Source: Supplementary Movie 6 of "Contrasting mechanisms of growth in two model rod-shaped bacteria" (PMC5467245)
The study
The authors follow the actin-like protein MreB, as a proxy for cell wall synthesis, in two rod-shaped bacteria, Bacillus subtilis and Escherichia coli, growing in different media and during a change of medium.

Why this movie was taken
It shows B. subtilis (label in the frames) in a perfusion microfluidic chamber (CellASIC) at 37 °C, switched from nutrient-poor S medium to nutrient-rich LB. Imaging is phase contrast, one panel, grey scale, with no fluorescent marker shown. In these experiments the B. subtilis cells carried a GFP fusion to Mbl, an MreB relative; the caption does not name the strain for this movie. The printed clock runs from 00:00:00 to 02:00:00, read as h:min:s. The caption says t=0 is the medium switch, so the first frame should be at the switch. The methods also describe 60 min in S medium in the chamber before the switch. Many frames are repeats (about 481 distinct of 1441). No scale is given.

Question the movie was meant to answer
What happens to cell dimensions and growth, if anything, over time after the medium is changed?

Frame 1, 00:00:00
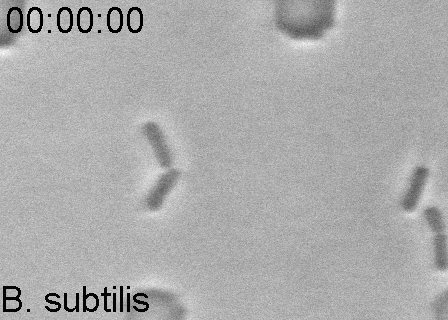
These Bacillus subtilis cells are rods held in shape by a thick peptidoglycan wall under turgor pressure, and they can enlarge only as fast as that wall is extended. In this species, the actin-like proteins MreB, Mbl and MreBH form short membrane filaments that travel around the cell girth with wall synthases. They insert new material along the cylinder while the poles stay largely inert. FtsZ-directed septation then divides the rod. The change to LB supplies ready-made amino acids and other building blocks, so cells can spend less on making them and more on ribosomes and growth. The experiment asks how quickly wall extension follows, and whether length and width change together.

At the switch, the few rods present are short, slim and well separated, as expected after growth in poor medium. Their uniformly dark phase contrast indicates intact, dense cytoplasm. Two rods meet end to end at a sharp angle, probably sisters that have finished or nearly finished separating, while another pair near the edge of the field shares a narrow junction, consistent with a recent or late division. The population was therefore probably already cycling in S medium, though one frame cannot give a growth rate. The large rounded bodies are probably chamber supports. Without a fluorescent signal, Mbl itself cannot be followed here, only its consequence, cell shape.

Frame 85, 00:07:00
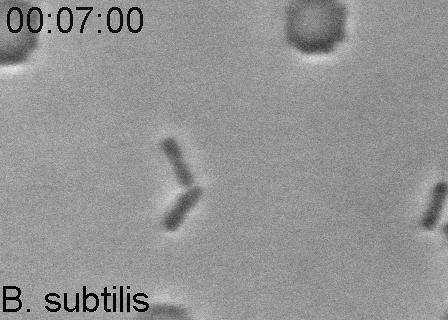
The cells keep extending their walls through the first minutes after the switch, with no visible arrest or swelling. Both rods of the angled pair and the separate rod nearby lengthen slightly, by roughly a tenth, while their width stays about the same. That fits continued insertion along the cylinder. The gain is close to the limit of measurement and gives no sign of a sudden acceleration, so most of it may be the growth rate carried over from S medium. Nutrient uptake can change within minutes, but building more ribosomes and wall-synthesis machinery probably takes longer.

The upper rod of the pair develops a faint waist near its middle, which persists and sharpens by 00:07:00. This is probably a division site becoming visible as the septum's outer wall begins to split. Its septum was likely started before the switch, so it need not be a response to LB. The sisters stay in contact at the same angle. The chamber supports shift along with the cells, so the shared displacement is drift, not motility.

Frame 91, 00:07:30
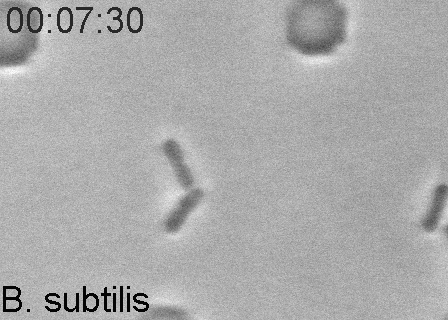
The cells show no resolvable change in length, width or division state over these 30 seconds, which is what steady wall extension predicts. Even a rod doubling every 20 to 60 minutes would lengthen by only about 1 to 2 percent in this time, too little to measure here. The interval therefore cannot show whether LB has begun to speed growth, but it does argue against an abrupt swelling or shrinkage of the cells at this point.

The upper rod of the angled pair keeps its mid-cell waist without clear deepening, so the probable division site is persistent. Splitting of the septal wall by hydrolases, if under way, is slower than this interval can reveal. The sisters also keep their angle and contact. The rods look slightly paler, but the whole image brightens, so this does not indicate loss of cytoplasm.

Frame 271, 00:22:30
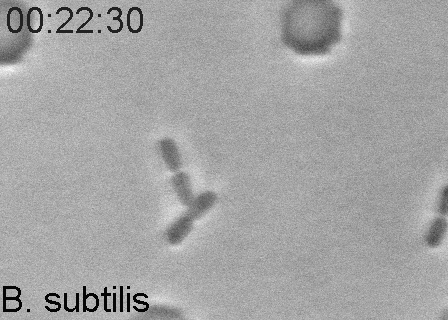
The rods keep lengthening and three of them move through division, so LB does not arrest either process. The upper and lower rods of the angled pair each gain roughly 25 to 30 percent over 15 minutes, corresponding to a doubling time of about 40 to 45 minutes. That is little or no faster than in the first minutes, so no clear acceleration has begun. The outer daughters do look stouter: near their free ends the apparent width rises by roughly 10 percent, mostly after 00:15:00. This could be real widening, with some new wall going into girth before elongation speeds up, although focus or a change in the medium's refractive index could contribute.

The upper rod's waist deepens into a clear gap, supporting the earlier reading of a division site. The lower rod and the one near the field edge follow, with waists emerging after about 00:12:30. Hydrolases are probably splitting septa whose assembly began near or before the switch.

The upper pair's inner pole now abuts the lower rod's side as that rod's end extends past it. Growth is probably sliding already separated cells against one another, so their contact is no longer fixed.

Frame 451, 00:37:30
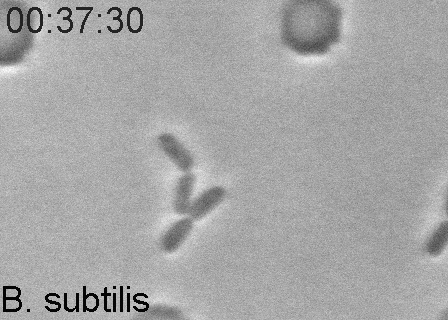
The four daughters are now mainly elongating, lengthening by roughly 20 to 30 percent in 15 minutes. Together they would double in about 40 to 45 minutes, no faster than in the previous interval, so these cells still show no growth acceleration more than half an hour after the switch. The stoutness progresses a little further: the outer daughters' apparent width reaches about 15 percent above its value at the switch and then stops rising. Extra wall may be going into girth while elongation waits for ribosome and wall-synthesis capacity to adjust, but a phase-contrast edge can shift with focus or medium, so true widening is probable and not proven. The thinner inner rod does not show it.

The lower pair's waist resolves into a distinct gap, supporting septal splitting by hydrolases. None of the four daughters shows a new waist, although unsplit septa could be hidden in phase contrast.

The upper sisters bend progressively at their junction, the inner one swinging as its far pole settles beside the lower pair's division site. Elongation against neighbours probably drives this, with residual wall material or adhesion acting as a hinge.

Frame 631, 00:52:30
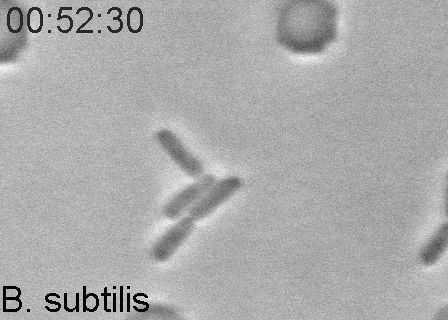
The four daughters keep elongating, now by roughly a quarter to a half each over 15 minutes. Their combined growth would double them in about 30 to 35 minutes, against 40 to 45 in the previous interval, so growth begins to accelerate here. The cells do not change together. The lower sisters speed up from about 00:42, reaching a doubling time near 30 minutes, while the upper rod lengthens more slowly, doubling in nearly 50 minutes from about 00:41 to 00:50, and quickens only in the last minute or two. Ribosome and wall-synthesis capacity may be catching up with LB at different times in different cells. The pale inner rod's apparent gain is uncertain, because it may have been tilted before. The outer daughters' apparent width has stopped rising and, in the upper rod, starts to fall slightly as elongation picks up.

No daughter shows a definite new waist, so elongation currently outpaces visible separation, although unsplit septa could be hidden.

The inner upper sister pivots about its junction, mostly before 00:47:30, until it lies alongside its neighbour. Its free pole leaves the lower pair's division site, so that resting place was temporary. Elongation against neighbours probably drives the turn, while the lower sisters stay in line, perhaps still joined by wall material.

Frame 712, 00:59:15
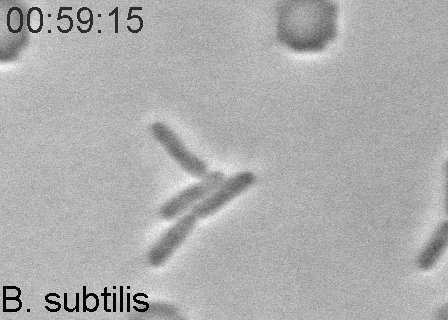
The cells are now clearly accelerating. The upper rod lengthens by a fifth to a quarter in under seven minutes and the lower sisters by a little under a fifth each, so together they would double in roughly 25 to 30 minutes, against 30 to 35 over the previous interval. The upper rod makes the change abruptly: it had been doubling in nearly 50 minutes, and within a few minutes of about 00:51 its pace corresponds to about 20. In the lower sisters the rise is more spread out. A slow build-up of ribosomes and wall precursors alone would not predict so sharp a change in one cell, so some limiting step may be lifted quickly there. Apparent width falls slightly in the upper rod as it speeds up, so new wall now goes mainly into length.

No daughter separates. The upper rod curves gently and the inner one is slightly kinked near its paler end; either could mark an early division site, but neither has a definite waist. The inner rod and its lower neighbour tilt slightly together as they elongate side by side, probably through mutual contact, while both sister junctions persist.

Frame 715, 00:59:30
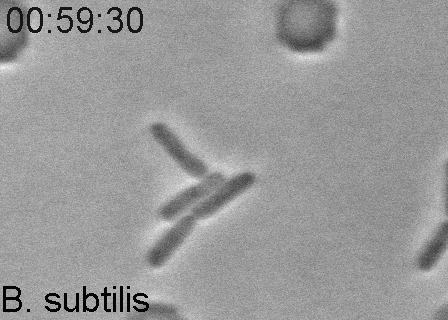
The cells show no resolvable change in length, width or division state over these 15 seconds. At the doubling time of roughly 25 to 30 minutes estimated just before, each rod should lengthen by less than 1 percent, so steady wall extension would be invisible here. The interval therefore neither supports nor weakens the faster growth, but it shows no abrupt swelling, shrinkage or lysis an hour after the switch.

The four daughters keep their arrangement, and neither the upper rod's curve nor the inner rod's kink sharpens into a waist. The inner rod's end beside its upper sister stays paler than the rest of the cell. That end is probably tilted out of focus where the rods crowd together, although a septum near the kink remains possible. The lower sisters' junction looks slightly crisper, but the whole image darkens and sharpens too, so this is not evidence of further septal splitting.

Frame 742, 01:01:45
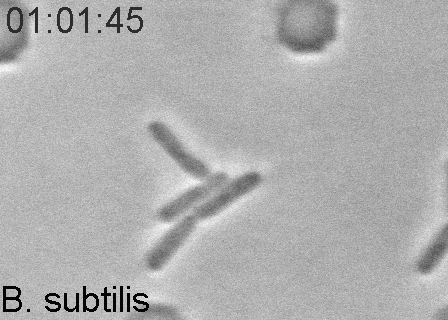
The cells keep lengthening at about the rate seen just before. Over these two and a quarter minutes the four daughters gain roughly 3 to 9 percent each, about 6 to 7 percent together. A doubling time of 25 to 30 minutes predicts 5 to 6 percent, so the gain fits continued fast growth, although it is close to measurement error and cannot refine the rate. Width shows no resolvable increase, so new wall still appears mainly to extend the cylinders.

Elongation pushes the free ends outward, most clearly the far pole of the rod beside the inner one, while both sister junctions hold. The upper rod's curve now looks slightly more like a bend with a faint mid-cell narrowing. This is probably an early division site, but the narrowing is barely above frame-to-frame flicker and could be simple bending against its sister. The inner rod's pale end persists, which fits a lasting tilt or focus difference, and its kink does not become a waist.

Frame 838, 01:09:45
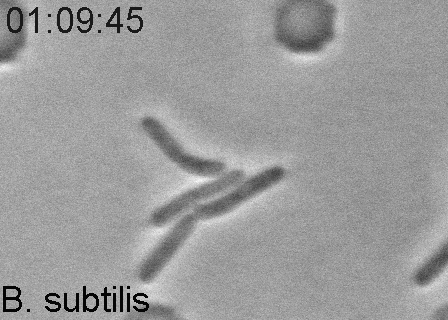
The cells are now clearly growing fast: over eight minutes the daughters lengthen by roughly 20 to 30 percent or slightly more, so together they would double in about 25 minutes. This confirms the acceleration, well beyond the 40 to 45 minutes seen in the first 40 minutes or so after the switch. The rate is nearly constant across these minutes, with the upper rod still doubling in about 20, so most of the speeding up appears to be over. That would fit ribosome and wall-synthesis capacity approaching the level LB supports. Width rises little, if at all, so elongation still dominates.

The upper rod bends progressively into a smooth arc as its inner end swings outward with the adjoining pole of the inner rod. Adhesion or residual wall material probably still couples these poles, so elongation loads the rod sideways. The faint mid-cell narrowing noted earlier does not deepen, so it was probably bending, though a hidden septum remains possible. The inner rod and its neighbour also curve slightly where they lie together, and the inner rod's pale end darkens somewhat, consistent with returning toward focus. No cell visibly separates.

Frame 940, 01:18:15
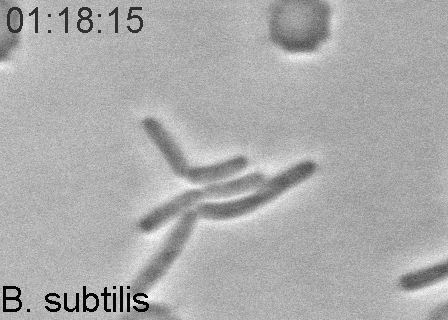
The cells keep growing fast and are now dividing again, the first visible divisions since the acceleration. The three daughters whose full length is visible each lengthen by roughly 30 percent in eight and a half minutes, a doubling time of about 20 to 25 minutes. That is similar to or slightly shorter than the last estimate. Width shows no clear rise, so the cylinders still take up most of the new wall.

The upper rod's smooth arc sharpens gradually into two straight halves meeting at a mid-cell corner. The inner rod then breaks into two segments at its kink, with a narrow gap clearest from about 01:16:45. Hydrolases are probably splitting finished septa, letting each junction act as a hinge. My previous reading of the upper rod's narrowing as simple bending now looks wrong; a septum was probably already there.

The lower sisters curve more without a definite waist, probably because elongation presses them against neighbours, although hidden septa remain possible.

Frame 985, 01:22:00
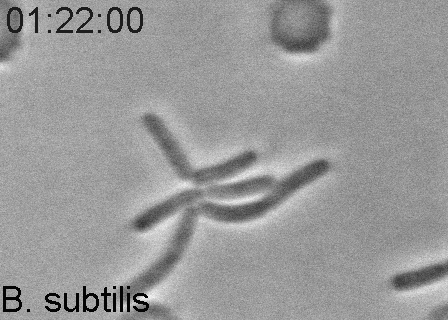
The cells sustain their fast growth, with no clear sign of further acceleration. The three rods visible along their whole length (counting both halves of each dividing rod) each lengthen by roughly 10 to 13 percent in under four minutes, a doubling time of about 20 to 27 minutes. This could mean that ribosome and wall-synthesis capacity is approaching its LB level, but the interval is too short to establish a plateau. Width shows no resolvable increase.

The upper rod's halves fold more sharply and a notch now marks their corner, supporting a splitting septum that acts as a hinge. The inner rod's two segments remain distinct and both elongate, so wall insertion continues through separation.

The lower sisters bend further as they grow: one becomes S-shaped where it passes the inner rod's tip, while the other develops a mid-cell bend. Contact and their persistent junction probably load them sideways. Given how the upper rod behaved, these bends could also mark hidden septa, but neither rod has a definite waist.

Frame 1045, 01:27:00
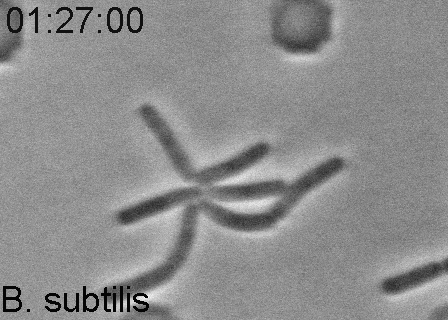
The cells keep growing fast, and the lower sisters now look closer to dividing. The traceable cells, counting the halves of dividing rods separately, each lengthen by roughly 13 to 20 percent in five minutes, a doubling time of about 20 to 28 minutes. This matches recent intervals and favours a rate levelling off in LB, though measurement error could hide a modest change. Width still shows no clear rise.

The lower sister beside the inner rod bows further, then its smooth curve gradually sharpens into a corner, clearest from about 01:26:15. Its partner's mid-cell bend also tightens. Septa are probably giving way as hinges, as in the upper rod, while the inner rod's growing tip presses on the bowed sister. Neither shows a definite gap, so buckling alone remains possible.

The separate rod at the field edge now displays a distinct waist, probably a splitting septum, but growth may have pushed an existing site into view.

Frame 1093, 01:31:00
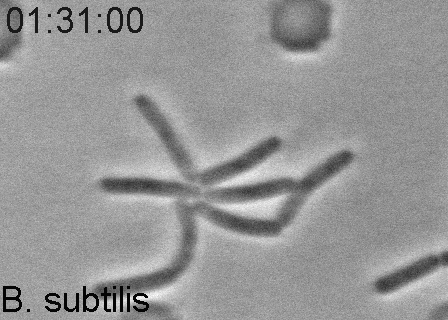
The cells hold their fast growth, and one lower sister now behaves like two hinged daughters. Traceable cells lengthen by roughly 12 to 16 percent in four minutes, a doubling time of about 19 to 25 minutes. This matches recent intervals within error and still favours a rate levelling off in LB. Width shows no resolvable rise.

The bowed sister beside the inner rod straightens into two arms meeting at a sharp mid-cell corner, most clearly after 01:30:15. Straight arms favour a splitting septum over simple buckling, although no gap is resolved. Its partner's bend also tightens but stays rounded, so that septum remains uncertain.

The inner rod's outer segment swings about 20 degrees away from this partner, roughly into line with its sister segment. The partner's inner pole slides past the bowed sister's pole beneath the swinging segment. Growth is probably wedging it there and levering the segment round its junction. The edge rod's waist persists, which supports division there.

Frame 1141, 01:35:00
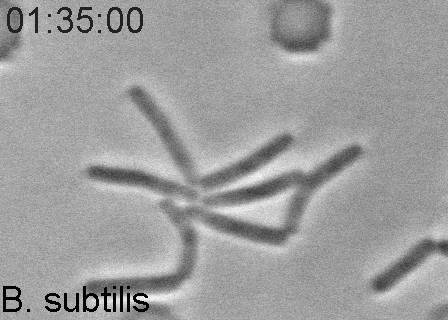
The cells sustain fast wall extension while more septa give way. Traceable daughters lengthen by roughly 12 to 18 percent in four minutes, a doubling time of about 17 to 24 minutes. That overlaps recent estimates, so a rate levelling off in LB remains plausible. Width shows no resolvable rise.

The bowed sister's corner gains an outer notch from about 01:32 to 01:33, and by 01:35:00 its two arms end in slightly offset poles. This supports a septum that hydrolases are splitting from the outer side of the fold. The lower partner's rounded bend tightens progressively into a corner between two straighter arms, clearest from about 01:33:45, which makes the septum I called uncertain more likely, although no gap is resolved. The edge rod swings to form a clear angle at its waist, which strengthens the reading of a splitting septum there.

The partner's inner pole keeps sliding past the bowed sister's pole and emerges on the far side, so growth appears to be driving separated ends across each other. The bowed sister's far arm bends where it meets the inner rod's tip, while its near arm straightens. Contact force is the likely cause, as both cells elongate against one another.

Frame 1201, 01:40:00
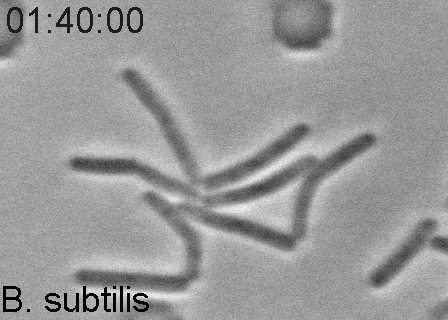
The cells sustain fast wall extension, and one daughter may be showing its next division site. Traceable daughters lengthen by roughly 13 to 20 percent in five minutes, a doubling time of about 19 to 28 minutes. This still favours a levelled-off rate in LB, and width shows no clear rise.

The inner rod's outer segment, which separated from its sister about 20 minutes ago, turns its gentle bend into a mid-cell corner between two straight arms, sharpest by 01:40:00. A new septum acting as a hinge would suit a cell cycle about as long as the doubling time, but no gap is resolved and crowding could have bent it.

The bowed sister's corner resolves further into two offset ends, the near arm's pole beginning to project past the far arm's, so this rod is now visibly dividing into two cells. The edge rod's daughter loses end-to-end alignment with its sister as its pole slides past hers, so hydrolases have probably cut most of their shared wall. The lower partner's corner sharpens and gains a slight outer notch, strengthening the septum reading, while its inner pole keeps growing beyond the bowed sister's.

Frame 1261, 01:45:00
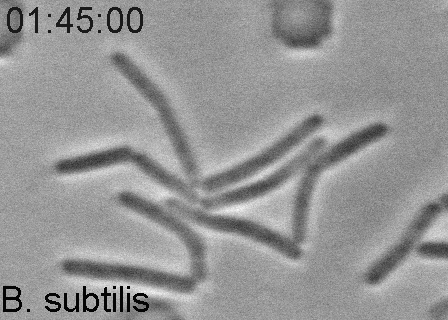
The cells hold their fast wall extension, and the case for a new division site in the inner rod's outer segment strengthens. Traceable daughters lengthen by roughly 15 to 20 percent in five minutes, a doubling time of about 19 to 25 minutes. This again favours a levelled-off rate in LB. Width shows no resolvable rise.

The outer segment's mid-cell bend roughly doubles, from about 20 to 45 degrees, while both arms stay straight. A stable hinge that keeps folding fits a splitting septum better than crowding, since its outer arm lies free, although no gap is resolved. The upper rod's outer half also bends slightly more at mid-cell, possibly an earlier stage.

The bowed sister's two arms slide apart at their corner until, by about 01:44 to 01:45:00, a small gap parts them and the near arm's pole juts past the far arm's, so their shared wall is probably nearly cut through. The lower partner's inner arm slides farther past the near arm and swings outward, remaining smoothly curved. The inner rod's tip likewise advances past the bend in the far arm, and the edge sisters slide farther alongside each other. Elongation is probably turning end-to-end sisters into overlapping neighbours.

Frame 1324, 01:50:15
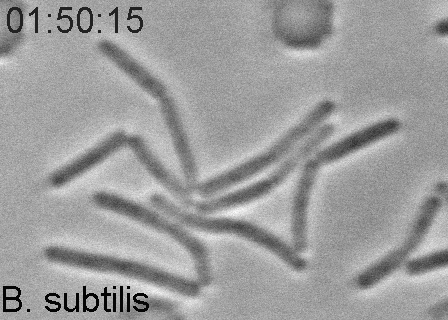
The cells keep up fast wall extension, and the inner rod's outer segment now resolves into two daughters. Most traceable cells lengthen by roughly 15 to 19 percent in just over five minutes, doubling in about 21 to 26 minutes, still a levelled-off rate in LB. Width shows no clear rise. The segment's fold deepens from about 45 to 75 degrees, and by 01:50:15 a notch splits its corner into two offset poles, confirming a septum that hydrolases are opening. About 33 minutes separate this from the segment's own visible separation, so my suggestion of a cycle matching the doubling time looks too short. Its daughters are probably being born longer than it was, although splitting lags septum closure.

The upper rod's outer half sharpens into a mid-cell corner between straight arms, strengthening the case for a septum there. The bowed sister's far arm also bends more sharply, so a septum may add to contact force. The edge daughter gains a mid-cell bend beside its sister's pole, which contact alone could explain.

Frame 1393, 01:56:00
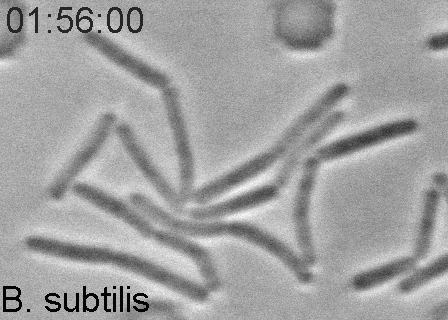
The cells keep up fast wall extension while division sites emerge almost together across the microcolony. Most traceable rods lengthen by roughly 16 to 22 percent in just under six minutes, doubling in about 20 to 27 minutes, still a levelled-off rate in LB with no clear rise in width.

The upper rod's outer half develops offset poles at its corner, supporting a septum that hydrolases are opening. The inner rod's inner segment now breaks sharply into two arms at mid-cell, and the bowed sister's far arm parts into two cells at its bend, so a septum had indeed joined contact force there. These follow the outer segment's split by only minutes. Cells descended from the same early rods have probably kept similar cycle timing. The lower partner's inner arm forms a waist midway, probably another site, though crowding could contribute.

The edge daughter's bend increases from about 30 to nearly 60 degrees, making a septum likelier than the contact-only explanation I offered earlier. The outer segment's two daughters fold beyond 100 degrees and part further, until one approaches the partner's inner arm. Little wall material probably still holds them together.

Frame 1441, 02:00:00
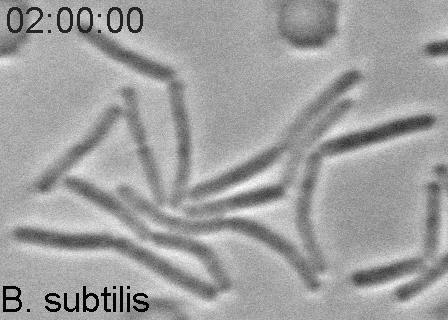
The cells end the two hours still extending their walls fast. Most traceable rods lengthen by roughly 13 to 17 percent in four minutes, doubling in about 18 to 23 minutes. Across the movie, the cells held an early doubling time of about 40 to 45 minutes for some 40 minutes, accelerated over the next 15 minutes or so, and then kept a nearly level pace. Such a lag followed by a fairly quick rise would fit capacity for ribosome and wall synthesis becoming available after a delay, although the movie does not show when LB itself reached the cells. Apparent width, which had risen by about 10 to 20 percent in the outer cells during the lag, has fallen back in most rods to about its starting value, so the fast-growing cells are much longer but not stouter.

The outer segment's two daughters slide past each other at their shared corner as one swings upright, supporting the reading that little wall still joins them. Both gain faint mid-cell kinks from about 01:58:45, possibly already the next division sites.

The waist in the lower partner's inner arm becomes a step between offset ends, making a septum likelier than crowding. Its outer arm sharpens into two straighter halves, another probable site. One daughter of the bowed sister's far arm bows further, perhaps just from growing while pressed at its ends.

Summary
Each *B. subtilis* rod enlarges by adding peptidoglycan to its side wall, then divides by building a septum that hydrolases split. The switch to LB interrupted neither process. For the first 40 minutes or so the cells kept a doubling time of about 40 to 45 minutes, and divisions already under way became visible from 00:07:00 to 00:37:30. Elongation then sped up over roughly 15 minutes: the lower sisters from about 00:42, the upper rod abruptly at about 00:51. Doubling took about 25 minutes by 01:00 and stayed near 20 to 25 until 02:00:00. The lag is probably the time needed to build ribosomes, precursors and wall-synthesis machinery, though slow arrival of LB in the chamber could add to it.

The four daughters showed no definite new separation until about 01:16:45, while they kept lengthening. Junctions then folded as hinges across the microcolony: the upper and inner rods by 01:18:15, the lower sisters by 01:35:00, and their descendants from 01:45:00 to 02:00:00. Growth slid the separated poles past one another, turning end-to-end sisters into crossing neighbours.

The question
The movie answers this partly. Cells became longer and grew faster after the switch, after a lag and not steadily from the start. Compare the short rods at 00:00:00 with those at 00:52:30 and 01:18:15; by 02:00:00 many visibly separate units are about twice the starting length or more. The rate rose mainly between about 00:42 and 01:00, then held nearly level. Apparent width rose by about 10 to 20 percent in the outer cells by 00:30 to 00:50, then mostly fell back toward its starting value while elongation was fast. This end point agrees with other work in which *B. subtilis* changes length and not width with growth rate (PMC6813450). Focus, medium and the lack of a scale limit the width reading. Hidden septa make true cell length uncertain. With a few related cells, no pre-switch frames and no unswitched control, LB is the likely cause but is not proven. The companion *E. coli* movie also speeds up only after several tens of minutes, so a delay shared by the chamber cannot be excluded. Mbl activity is not shown.

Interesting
1. Visible separation lagged elongation: almost none occurred from about 00:37:30 to 01:16:45, and later daughters separated at greater length. Division may adjust to LB more slowly than wall growth, for example through nutrient-dependent inhibition of FtsZ by UgtP (reviewed in PMC8270655), or hydrolases may split septa later. In this species septation and wall separation are known to be separate in time (PMC6813450). I am fairly sure of the lag, not its cause. A membrane dye with FtsZ-GFP would separate the two.

2. The outer cells seemed to widen before they sped up, and the upper rod narrowed slightly as it accelerated. New wall may have gone partly into girth until faster elongation took over. The apparent change is measured in three cell lineages and chamber supports stayed equally sharp, but the cell edge in phase contrast is indirect. A membrane or wall label through the shift, with a medium-to-same-medium switch as control, would test it.

3. Several related cells split within minutes of one another (about 01:50 to 01:56). Inherited size or cycle state may keep relatives in step. Confidence is low from so few; tracking many lineages, with unrelated cells of equal age as controls, would test it.

4. Junctions folded sharply before any gap appeared, and poles stayed in contact afterward. One side of the septal wall may split first, leaving the rest as a hinge, while growth supplies the force. The folding is clear; the mechanism is a guess. Fluorescent D-amino acid labelling, hydrolase mutants (such as *lytF* or *cwlO*) and growth without crowding would test it.

